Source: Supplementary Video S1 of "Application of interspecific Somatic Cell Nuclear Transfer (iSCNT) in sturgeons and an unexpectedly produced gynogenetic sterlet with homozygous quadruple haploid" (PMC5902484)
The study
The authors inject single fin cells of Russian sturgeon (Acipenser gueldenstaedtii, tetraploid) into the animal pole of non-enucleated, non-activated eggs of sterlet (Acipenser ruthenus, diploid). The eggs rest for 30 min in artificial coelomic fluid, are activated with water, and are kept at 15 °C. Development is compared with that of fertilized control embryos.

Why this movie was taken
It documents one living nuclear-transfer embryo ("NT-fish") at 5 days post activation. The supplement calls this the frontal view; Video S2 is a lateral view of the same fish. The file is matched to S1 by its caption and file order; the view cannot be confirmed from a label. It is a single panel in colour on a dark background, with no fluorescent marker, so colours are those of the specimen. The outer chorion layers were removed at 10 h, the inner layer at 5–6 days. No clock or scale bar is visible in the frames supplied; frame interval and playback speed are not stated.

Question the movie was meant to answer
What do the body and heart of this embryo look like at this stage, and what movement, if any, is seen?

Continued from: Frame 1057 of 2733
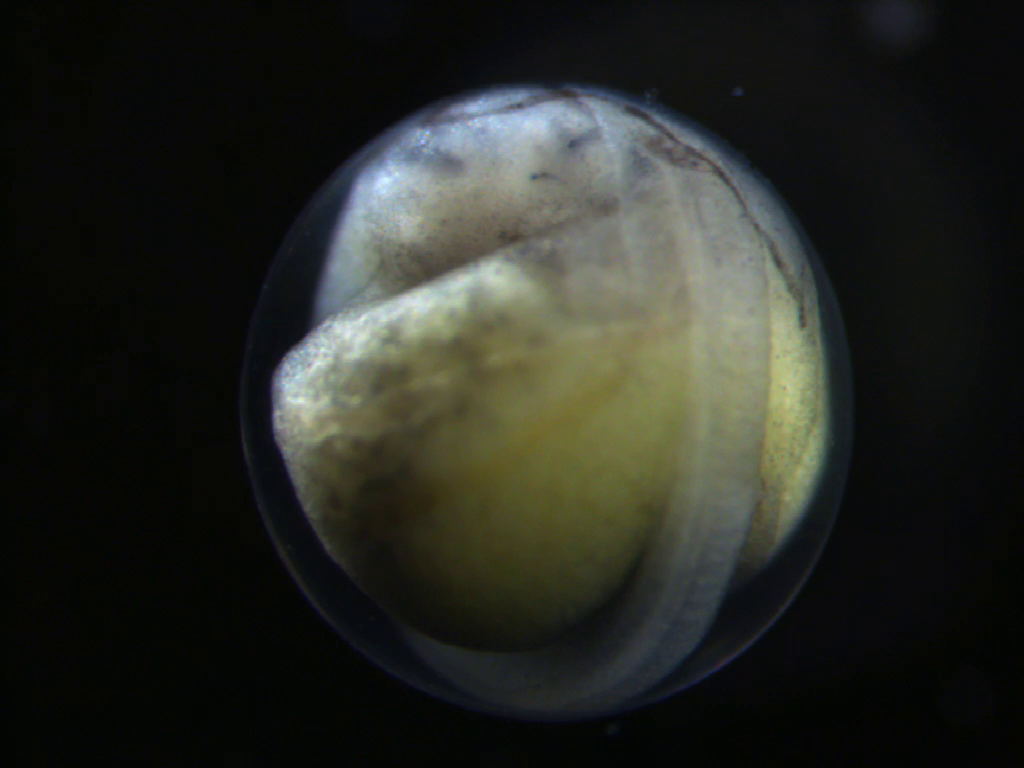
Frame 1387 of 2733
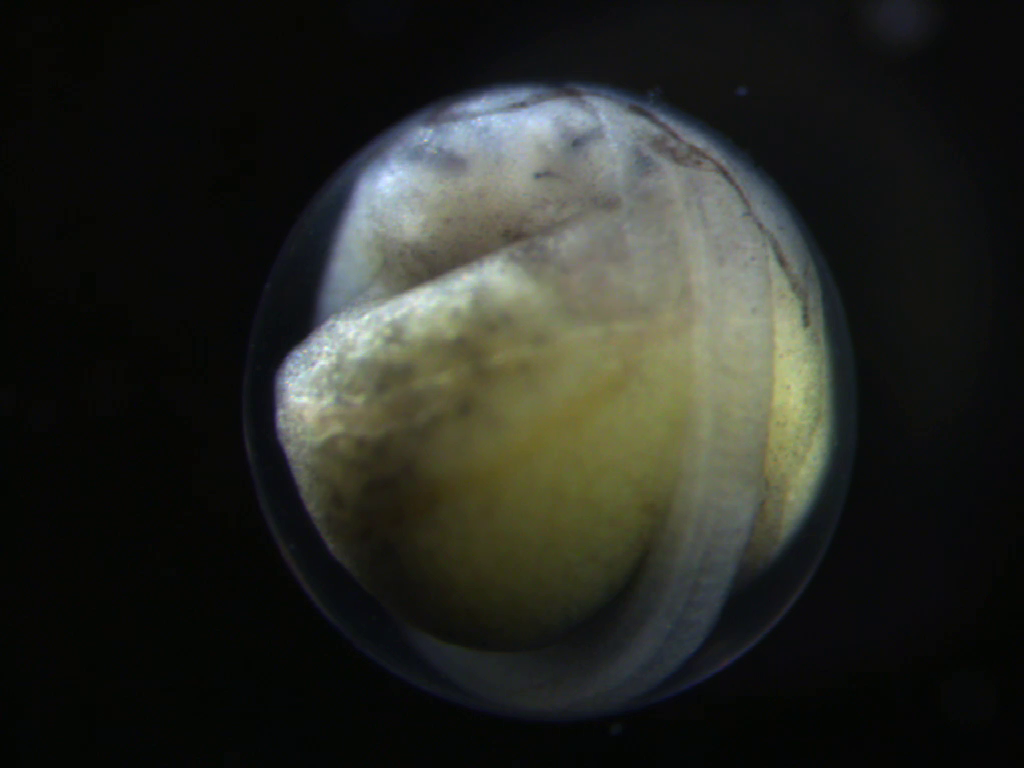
The heart goes on beating through this stretch at the same even pace, filling four times. Its yolk-side compartment is pinkish under a sharp arch at frame 1112 and pales soon after. At 1167 it carries only a weak tint, on the way up to the next filling at 1186 to 1216. It is pale at 1222, tinted again from 1251 to 1316, pale at 1332 and full at 1351 to 1381. A faint outline survives in the pale phase at 1222, as it did at 1057, which fits a chamber losing blood without fully collapsing, although thinner wall muscle could look similar.

At 1387 the tint is weak and seems spread toward the head fold rather than gathered against the yolk. This is an intermediate phase just after a filling, perhaps with blood shared between successive heart segments, but one view cannot show passage from one to the next. The warm band at the yolk margin persists through both phases, as a venous inlet might, yet no moving cells confirm that.

The trunk myotomes show no bend: head, tail and envelope share the small late drift.

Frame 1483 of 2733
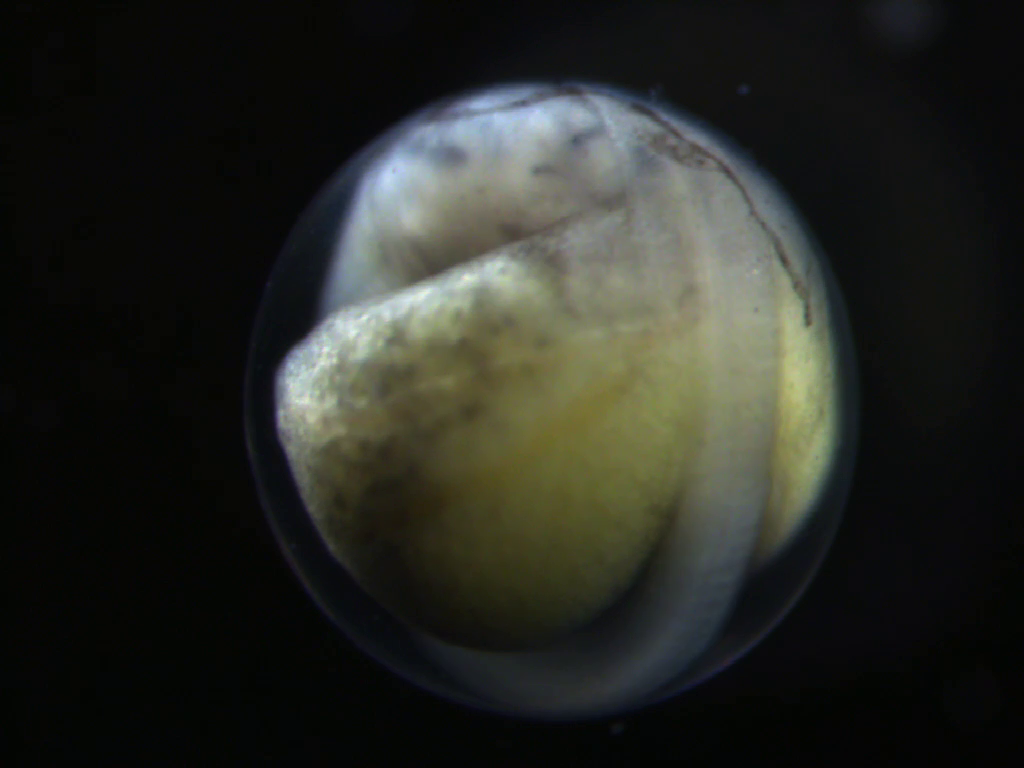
The heart completes another partial cycle. Its chamber is weakly tinted at frames 1387 and 1419, fills with a pinkish patch beneath a sharp arch against the yolk by 1451, and is pale again at 1483. Blood entering and leaving remains the likeliest explanation. The last paling coincides with a deeper focus, which blurs the fin-fold edge and the myotome blocks, so it is weaker evidence than the pale phases seen with steady focus. Still, dark spots along the yolk and pericardial margin, probably pigment cells, stand out at 1483 beside the faded chamber, so that depth is not simply lost from view. The interval cannot give a beat rate or flow direction.

The trunk drifts slightly outward from 1451 to 1483, while the dark line and the speck over the band barely move. As at 631 to 649, the change accompanies refocusing, so an apparent shift is more likely than a myotome contraction. That speck, which I earlier placed on the band, may instead lie on the envelope.

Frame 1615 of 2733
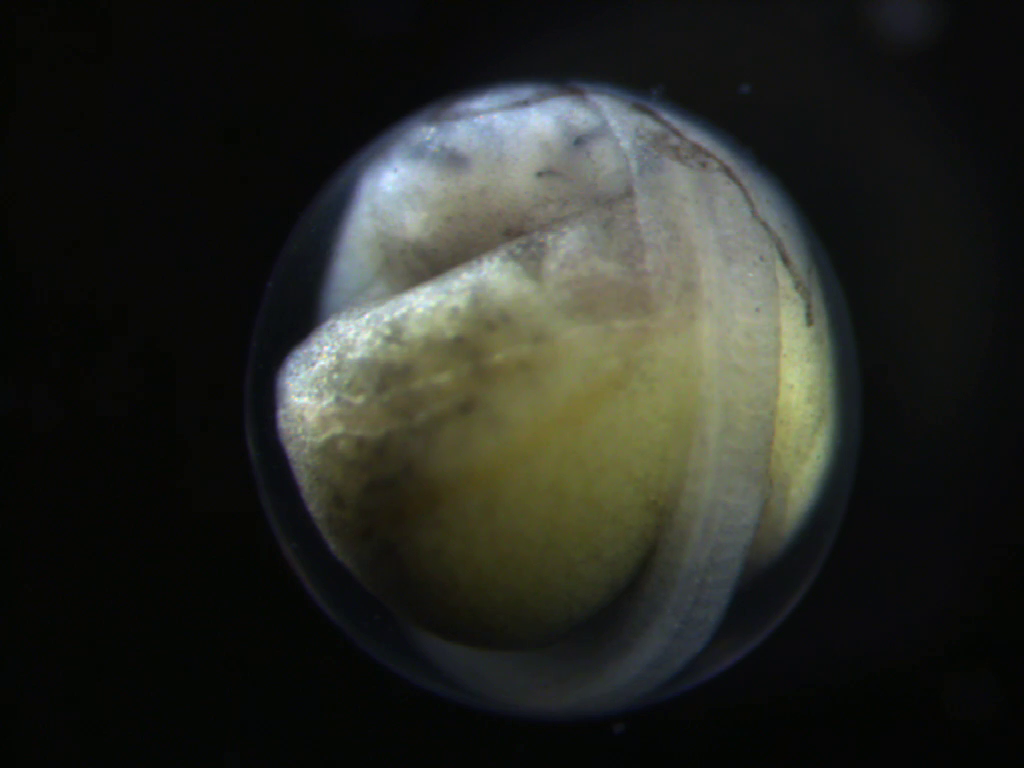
The heart completes another paling and refilling, and this stretch helps separate its beat from the focus. Its chamber is pale at frames 1483 and 1505, pinkish beneath the arch from 1527 through 1571, pale at 1593 and pinkish again at 1615. At 1549 and 1571 a deeper focus blurs the overlying fin-fold edge, yet the filled chamber stays plain; at 1593 the myotome blocks and the pigment grains beside the chamber are sharp, yet the tint is gone. I therefore trust the paling at 1483 more than I did in that note.

A rounded outline survives at 1593, consistent with a wall that relaxes around less blood, although a change in wall thickness could contribute. The pale part under the head fold and the pinkish yolk-side part may be successive heart segments, but transfer between them is not visible.

The trunk shows no clear bend; its sharper blocks at 1593 and 1615 come from refocusing, so its muscle still appears quiet.

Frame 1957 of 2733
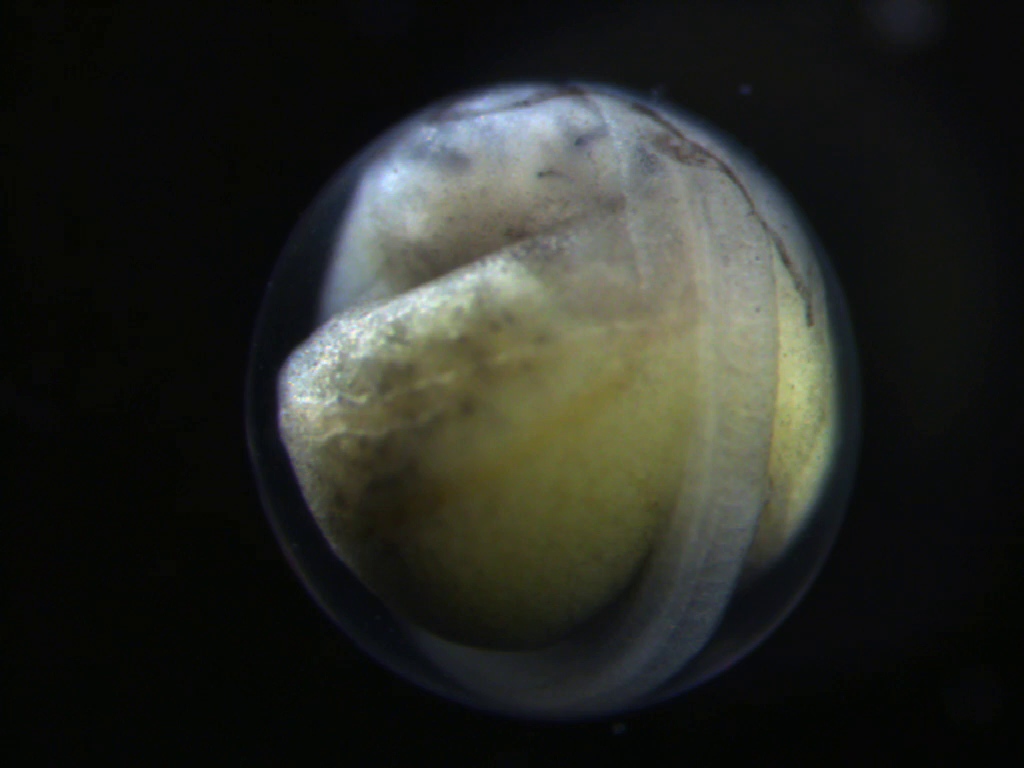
The heart is still beating evenly, and it fills and empties three times in this stretch. After the filling at frame 1615 the chamber is weakly tinted by 1672. At 1729 it is full, with a rounded, pale-bordered lobe toward the head fold above the pink tissue against the yolk. It pales, is tinted again at 1786 and through 1841, pales briefly, and is full once more at 1900, with both arch and tint strong. It is fading after that and has only a trace of tint at 1957.

The lobe at 1729 is the same arched form that marked the filled chamber at 37, 577 and 661. It brightens together with the pink compartment, so it belongs to one phase of the beat and gives little support for segments filling one after another. It may be a wall or segment turned toward the light as the looped tube changes shape.

Head pigment and yolk grain stay equally sharp throughout, so the fading at 1957 is the heart's own. The trunk makes no bend, and its blocks and axial stripe hold their place from one view to the next, so the heart remains the only muscle convincingly active.

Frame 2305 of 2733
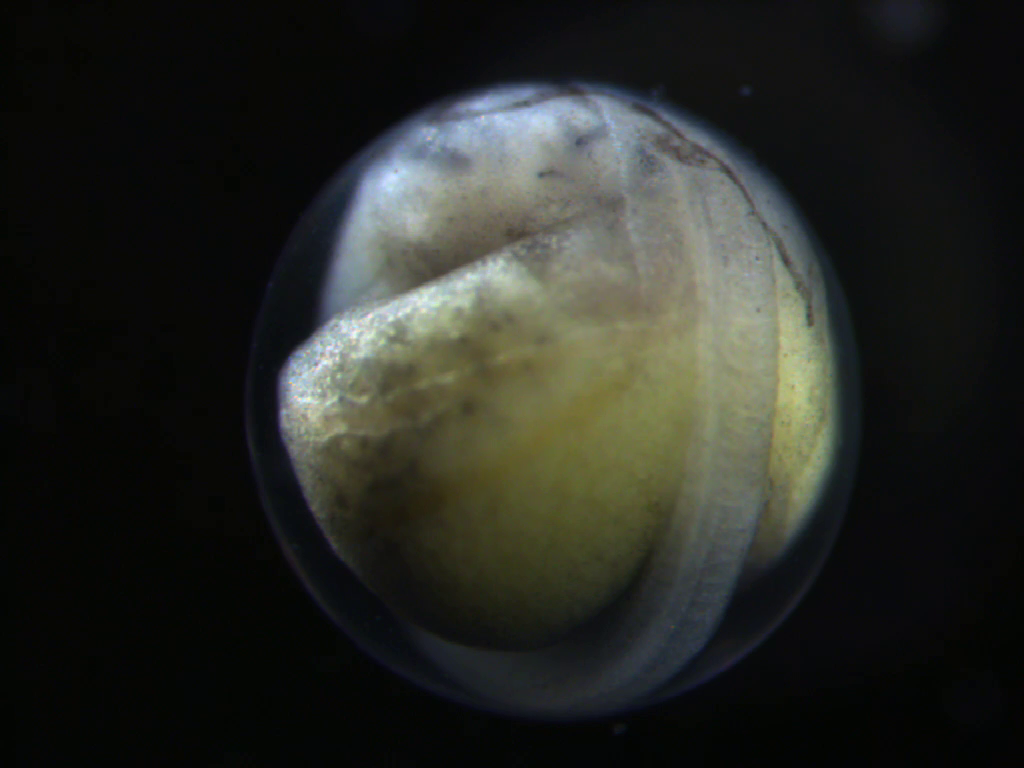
The heart fills four more times and returns to the same form each time, as expected if contraction is organised in a fixed pattern. From its weak state at 1957 the chamber is full at 1976 to 2006, pale at 2015, tinted at 2046 to 2106, and pale with a faint outline at 2131. It is full again at 2141 to 2171, fading through 2189 and full at 2247, with its rounded, pale-bordered lobe near the head fold and pink tissue behind it. It pales next and is refilling by 2305, when the lobe is softer and the tint lies mainly against the yolk.

The lobe accompanies every strong filling, so it is a regular part of the cycle. A darker gap between it and the yolk shoulder deepens as the lobe brightens. That gap may be pericardial space opened as the wall pulls away, or the looped tube swinging as it contracts. Head pigment and the fin-fold edge stay sharp in both pale and filled phases.

The trunk myotomes stay still in every view, although a brief twitch between views would be missed. The true heart rate and the direction of blood flow remain unreadable.

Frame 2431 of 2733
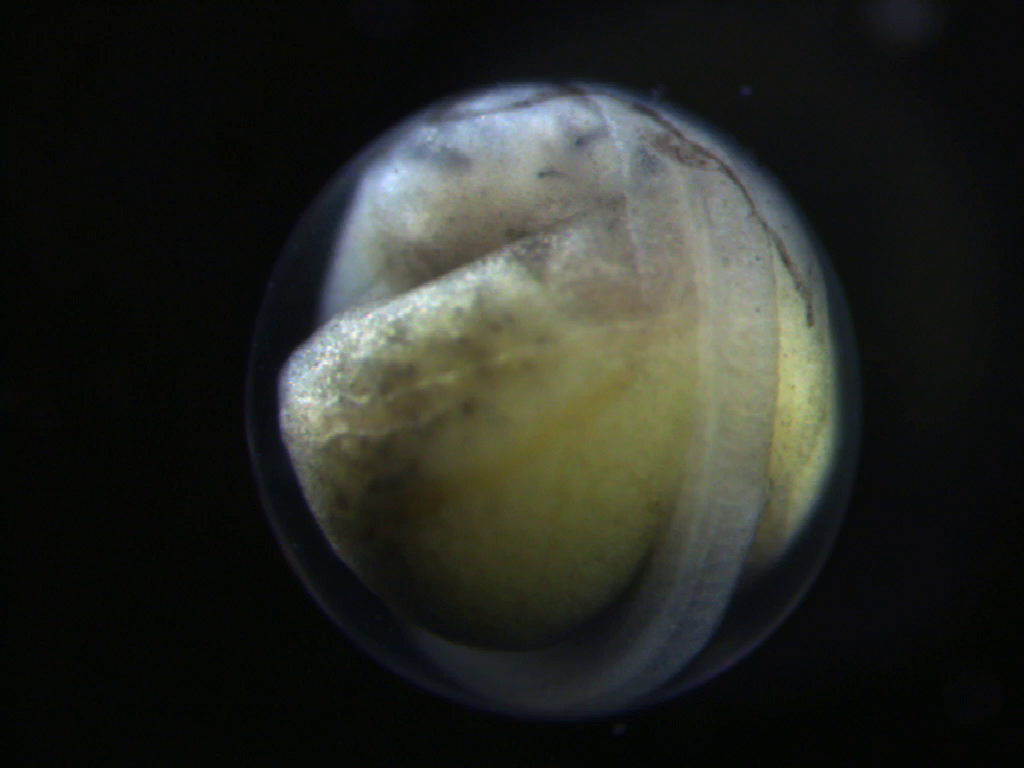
The heart empties and refills once more, with the paling now caught between two closely spaced filled views. Its yolk-side chamber stays pinkish, with varying borders, from frame 2305 to 2368, is nearly even grey at 2389, and is tinted again by 2410. By 2431 the pink tissue sits compactly against the yolk beneath a clear pale arch. The head pigment and fin-fold edge stay sharp throughout, so contraction moving blood out, followed by relaxation and refilling, remains the best explanation. The filled views may belong to different beats, so their number says nothing about how long filling lasts.

A warm streak runs obliquely across the yolk surface toward the heart region and keeps its place through both phases. It could be a yolk vein returning blood to the venous end, although a yolk furrow or pigment would look similar and no moving cells are visible. The trunk myotomes remain still.

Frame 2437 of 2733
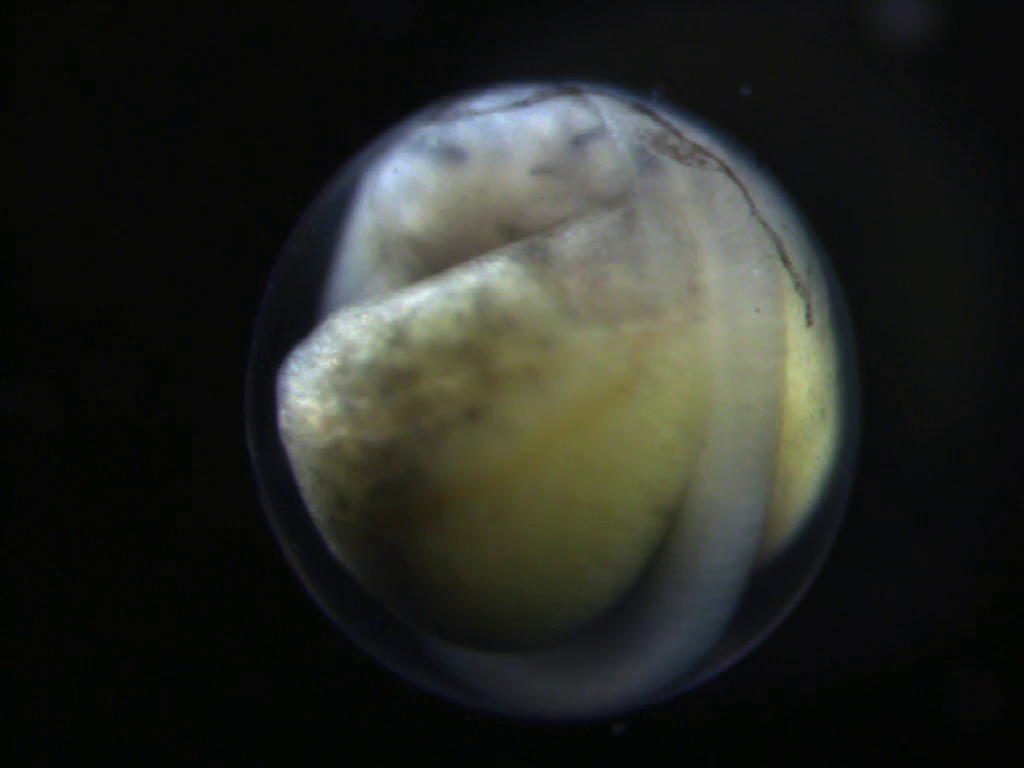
The heart has probably begun another paling phase, as its rhythm would have it at this moment. The compact pinkish patch against the yolk at frame 2431 is already diffuse and greyer by 2434, a single step between recorded views that 2437 only repeats. A faint tint and an outline remain, as a chamber losing blood without collapsing would look. The focus changed at the same moment, blurring the head pigment and the grain of the yolk surface, so part of the fading may be optical.

The tail's axial band also lies slightly outward by 2437, but the head is displaced by a similar amount in the opposite direction while the envelope stays put. The same pattern came with refocusing at 595 and 1483. Structures at different depths displaced differently by the change of focus explain this, so it gives no evidence of a myotome contraction.

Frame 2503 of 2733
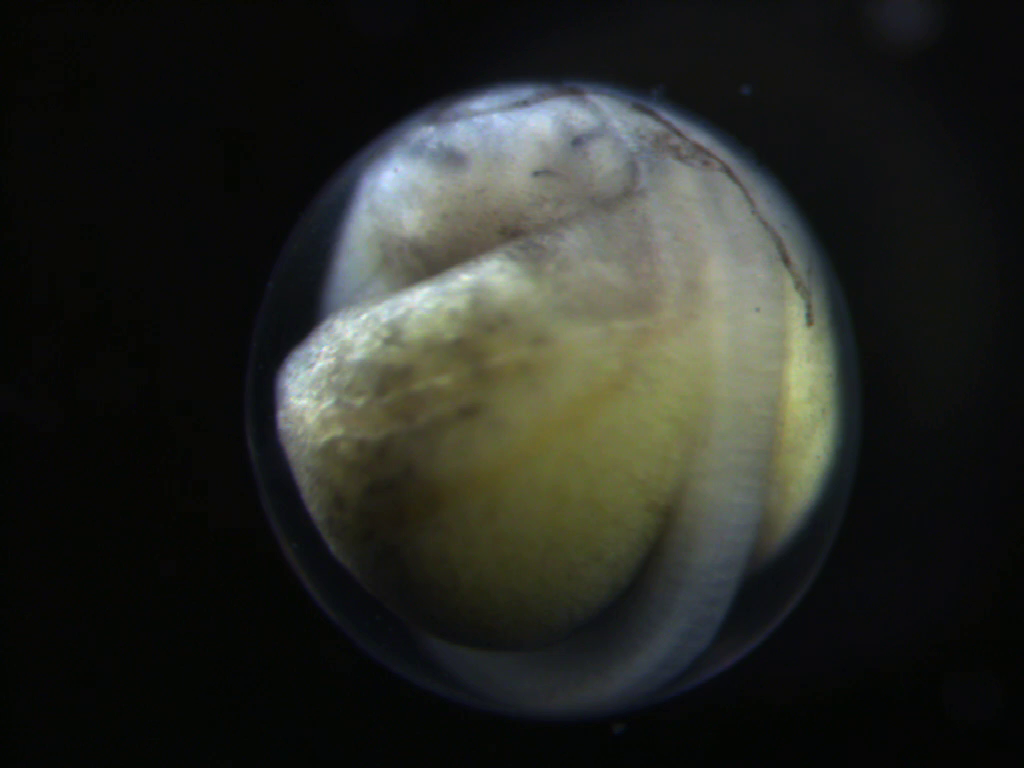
The heart is passing through the pale part of its cycle, which supports real emptying as the cause of the fading at frame 2437. Only two recorded views cover this stretch. The second, from about 2470 through 2503, shows a diffuse grey-pink area with a faint outline, and the compact patch and bright arch of 2431 have not yet returned. Both views carry the weak tint that the steady rhythm gives on either side of an empty chamber, so there is no sign of a pause. Head pigment and yolk grain are sharper in the second view, so blur alone cannot explain the missing tint.

The trunk myotomes give no clear twitch. Focus is only partly restored: the blocks and the fin-fold edge are still soft at 2503, and the axial band remains slightly outward together with the opposite displacement of the head.

The rounded outgrowth on the head beside the fold has a distinct rim, consistent with a developing sense organ, though its identity remains uncertain.

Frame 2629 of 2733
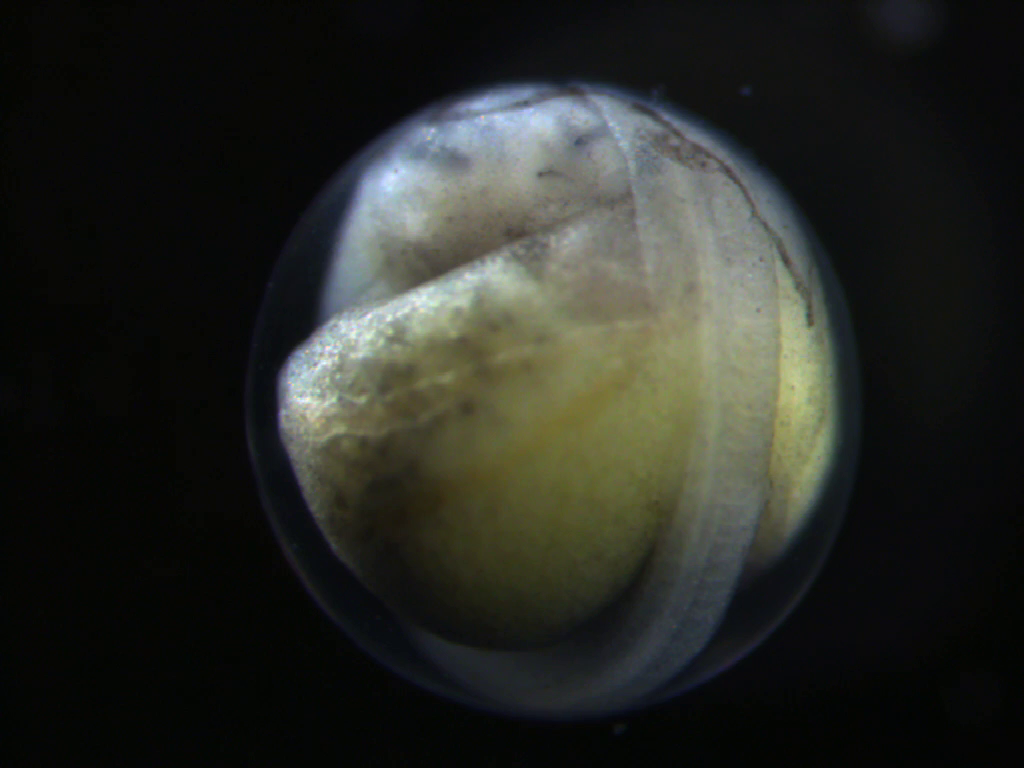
The heart is still beating, in step with the rhythm it has kept from the start. Its yolk-side chamber is pinkish beneath a sharp pale arch at 2524, largely loses its tint at 2545 and 2566, and regains it from 2587 to 2629. The fin-fold edge is visible in both the pale view at 2566 and the tinted views that follow, so blood leaving and re-entering the chamber remains a better explanation than focus. The tinted views from 2587 to 2629 fall in one filled phase of the apparent cycle, although a faster true beat could place them in separate beats. Neither the true rate nor flow direction can be read.

The tail's fin fold again crosses the head outgrowth and part of the heart as focus returns to the surface. The axial band's outer border lies slightly further inward by 2629, but its internal stripe and myotome blocks sharpen along with it. Refocusing is therefore likelier than a contraction, and the trunk muscle still gives no convincing twitch.

